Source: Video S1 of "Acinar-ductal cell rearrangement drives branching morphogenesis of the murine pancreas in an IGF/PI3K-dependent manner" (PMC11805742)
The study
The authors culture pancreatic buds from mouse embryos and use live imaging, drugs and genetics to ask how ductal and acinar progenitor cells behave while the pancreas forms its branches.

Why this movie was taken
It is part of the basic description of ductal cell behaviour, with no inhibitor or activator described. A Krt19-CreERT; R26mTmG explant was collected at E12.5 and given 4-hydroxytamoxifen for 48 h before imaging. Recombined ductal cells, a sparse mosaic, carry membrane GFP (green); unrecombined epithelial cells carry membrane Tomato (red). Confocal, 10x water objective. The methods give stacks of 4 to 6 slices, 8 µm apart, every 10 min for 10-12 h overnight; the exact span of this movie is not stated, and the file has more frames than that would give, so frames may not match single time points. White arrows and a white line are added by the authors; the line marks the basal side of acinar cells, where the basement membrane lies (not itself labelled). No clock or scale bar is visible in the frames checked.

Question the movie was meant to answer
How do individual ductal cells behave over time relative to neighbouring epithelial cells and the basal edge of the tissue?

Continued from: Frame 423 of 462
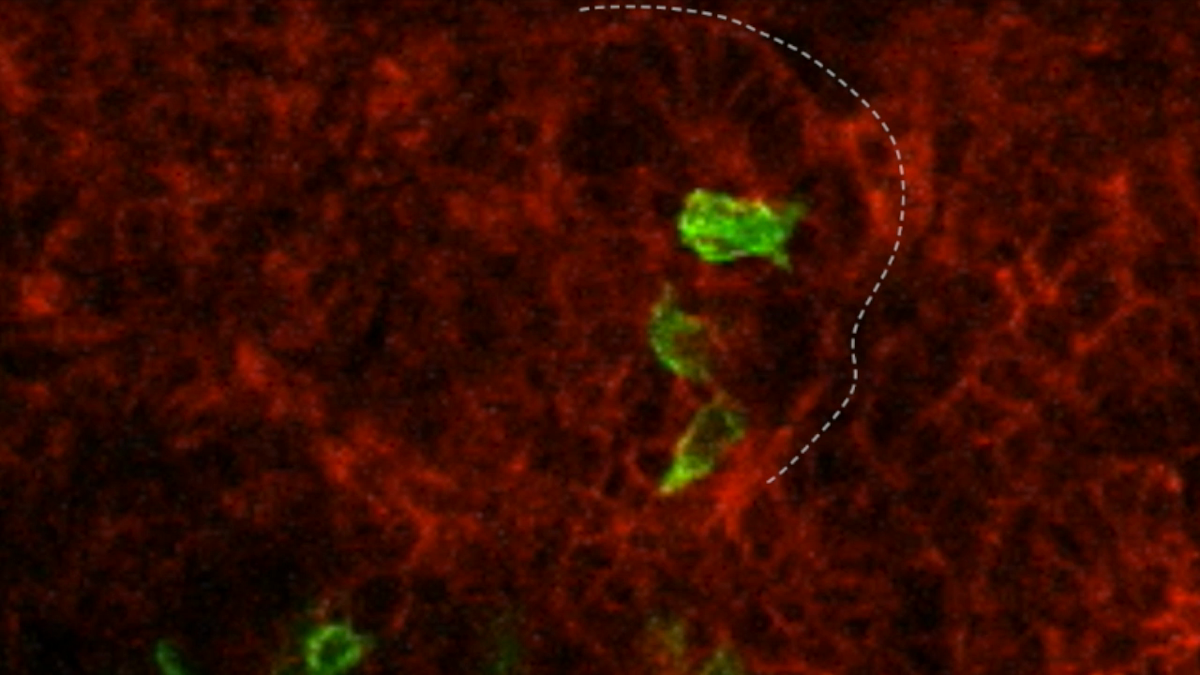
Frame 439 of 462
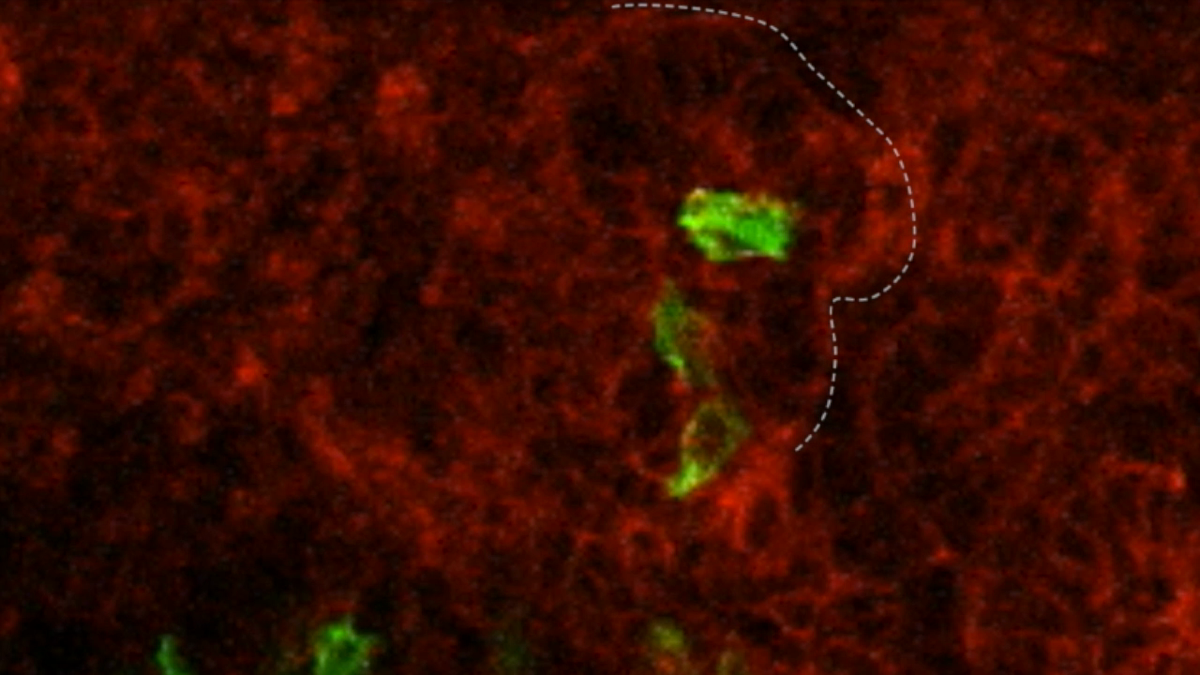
The front ductal cell probably withdraws both prongs, or fills the space between them, ending another round of probing without a net advance. From one image to the next the two-pronged front becomes a blunt face, and GFP becomes stronger and more even in the outer lobe beside a more sharply outlined rear compartment. That contrast suggests the two cells are still pressed together, although membrane seen face-on could produce it. The surrounding Tomato-positive tissue changes little, so the loss of the prongs is probably real, although such thin processes could still lie just outside the plane.

The pair now lies nearer the marked dip only because the line was redrawn inward before any cell moved; basal contact remains unshown. After the tissue changes, however, a Tomato-positive band partly follows the sharper notch, which again favours a cleft between acinar lobes.

The trailing cell stretches from a crescent into a slanted strip as the rearmost cell broadens but keeps its tail. Their facing ends now nearly meet with little strand between them, which fits direct contact without proving it.

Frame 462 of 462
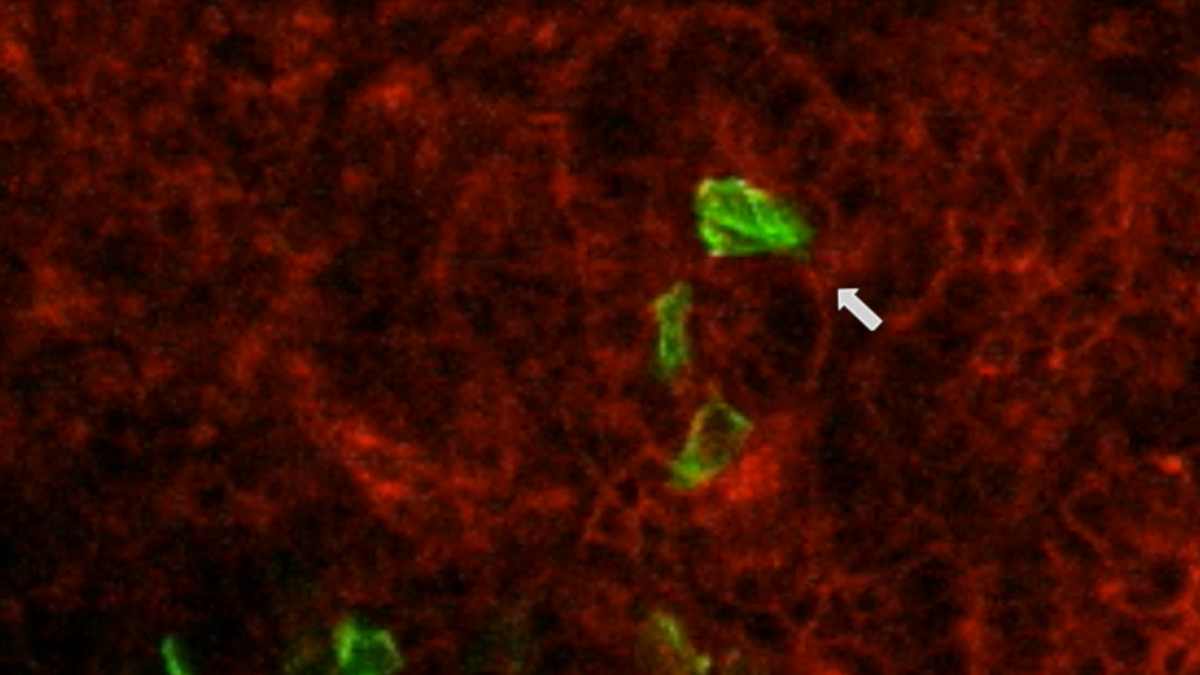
The ductal pair ends by stretching toward the notch in the acinar flank, probably through renewed actin-driven extension. It first becomes a faceted block with GFP seams converging toward its lower outer side. In a second step it narrows into a wedge with a faint fine tip pointing at the notch. The seams mean the earlier even signal probably hid membranes that persisted, though a focal shift could contribute.

The pair's rear also advances, while the rearmost ductal cell barely moves outward, so this is not simply uniform drift. The authors' arrow replaces the line at the notch, where a thin Tomato-positive arc bounds the lower acinar lobe. That arc supports a real cleft. The tip now nearly meets its upper end, so basal contact is again plausible, as it was when the long process held its place at the flank, but still unproven.

The trailing cell becomes a narrow upright column. Over the movie, these ductal cells keep remodelling and probing while largely holding their neighbourhood: once drift of the explant is allowed for, the pair's centre ends within about half a ductal cell length of where it began.

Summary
Ductal progenitors in the branching pancreas stay within a coherent epithelium while changing shape and contacts, probably through actomyosin and adherens junctions, neither labelled here. By frame 23 one GFP-positive ductal cell has been replaced by two pressed lobes of the same total area, probably daughters, inside a cap of acinar cells. The pair respreads (frames 55-105), then extends a slender process to the flank of the cap. From frame 119 to 180 its tip keeps its place among the neighbouring cells while the bodies creep up behind it; it then withdraws (189-219). The pair repacks (219-268), then makes shorter, changing protrusions (268-439). By 462 it forms a wedge pointing at a notch between acinar lobes. The whole field, including tissue far from the cap, drifts the same way, and this accounts for about five-sixths of the pair's apparent travel; the remainder is about half a cell length. The file holds 38 distinct images of about 12 frames each. If they are 10 min apart, it spans roughly 6 h and the process held for 40-50 min. Tomato and GFP necessarily change together at each new image, which is no evidence for focal shifts.

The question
The movie answers it partly. Individual ductal cells repeatedly extend, retract and repack among Tomato-positive neighbours (frames 55, 123, 189, 251, 297, 373, 462), yet the pair stays together and keeps roughly its place within the cap. In other untreated explants of this study, tracked ductal cells likewise make short, winding paths. Their relation to the basal edge is less clear. The authors' arrow marks the process tip while it holds its place (frames 119-188), just inside the last marked edge, and their last arrow marks the notch that the final tip nearly meets. Both fit transient basal contact, with retreat between. The line cannot settle it: it is redrawn over unchanged images, so marked gaps and dips change without the tissue moving. Without a basement membrane label, and with one small group followed, neither contact nor how typical this is can be settled.

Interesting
1. The ductal process and later tips point toward the flank where a notch is seen at the end (frames 123, 251, 373, 462), and a Tomato-positive boundary already curved in to the side lobe at frames 37-55. Ductal cells might help place or hold a cleft, or simply extend where acinar packing is loosest. In the study's fixed stack, a basement-membrane-lined cleft ends directly on cells at the lobe's centre, so such contact is anatomically possible. Low confidence in cause. Test: label laminin, image in 3D, and ablate the ductal cell before the notch forms.

2. The probable daughters stay together while trading shape, often with a strong GFP seam between them. This contrasts with the ureteric bud, where one daughter usually moves one to three cells away [PMC4760680]. Strong adhesion may let them share a route between acinar cells. Moderate confidence in the pairing, lower in the division. Test: add a nuclear reporter and mosaically reduce E-cadherin.

3. The trailing ductal cell keeps a thin process toward the pair (251-323), and a strand later nearly bridges it to the rearmost cell (423). Ductal cells may keep contact across intervening neighbours, or follow a shared lumen. In the study's actin movie, actin-rich lumens do branch through the centre of such lobes. Moderate confidence in the process, low in its function. Test: label the apical surface, image at higher resolution, and sever the process by laser.

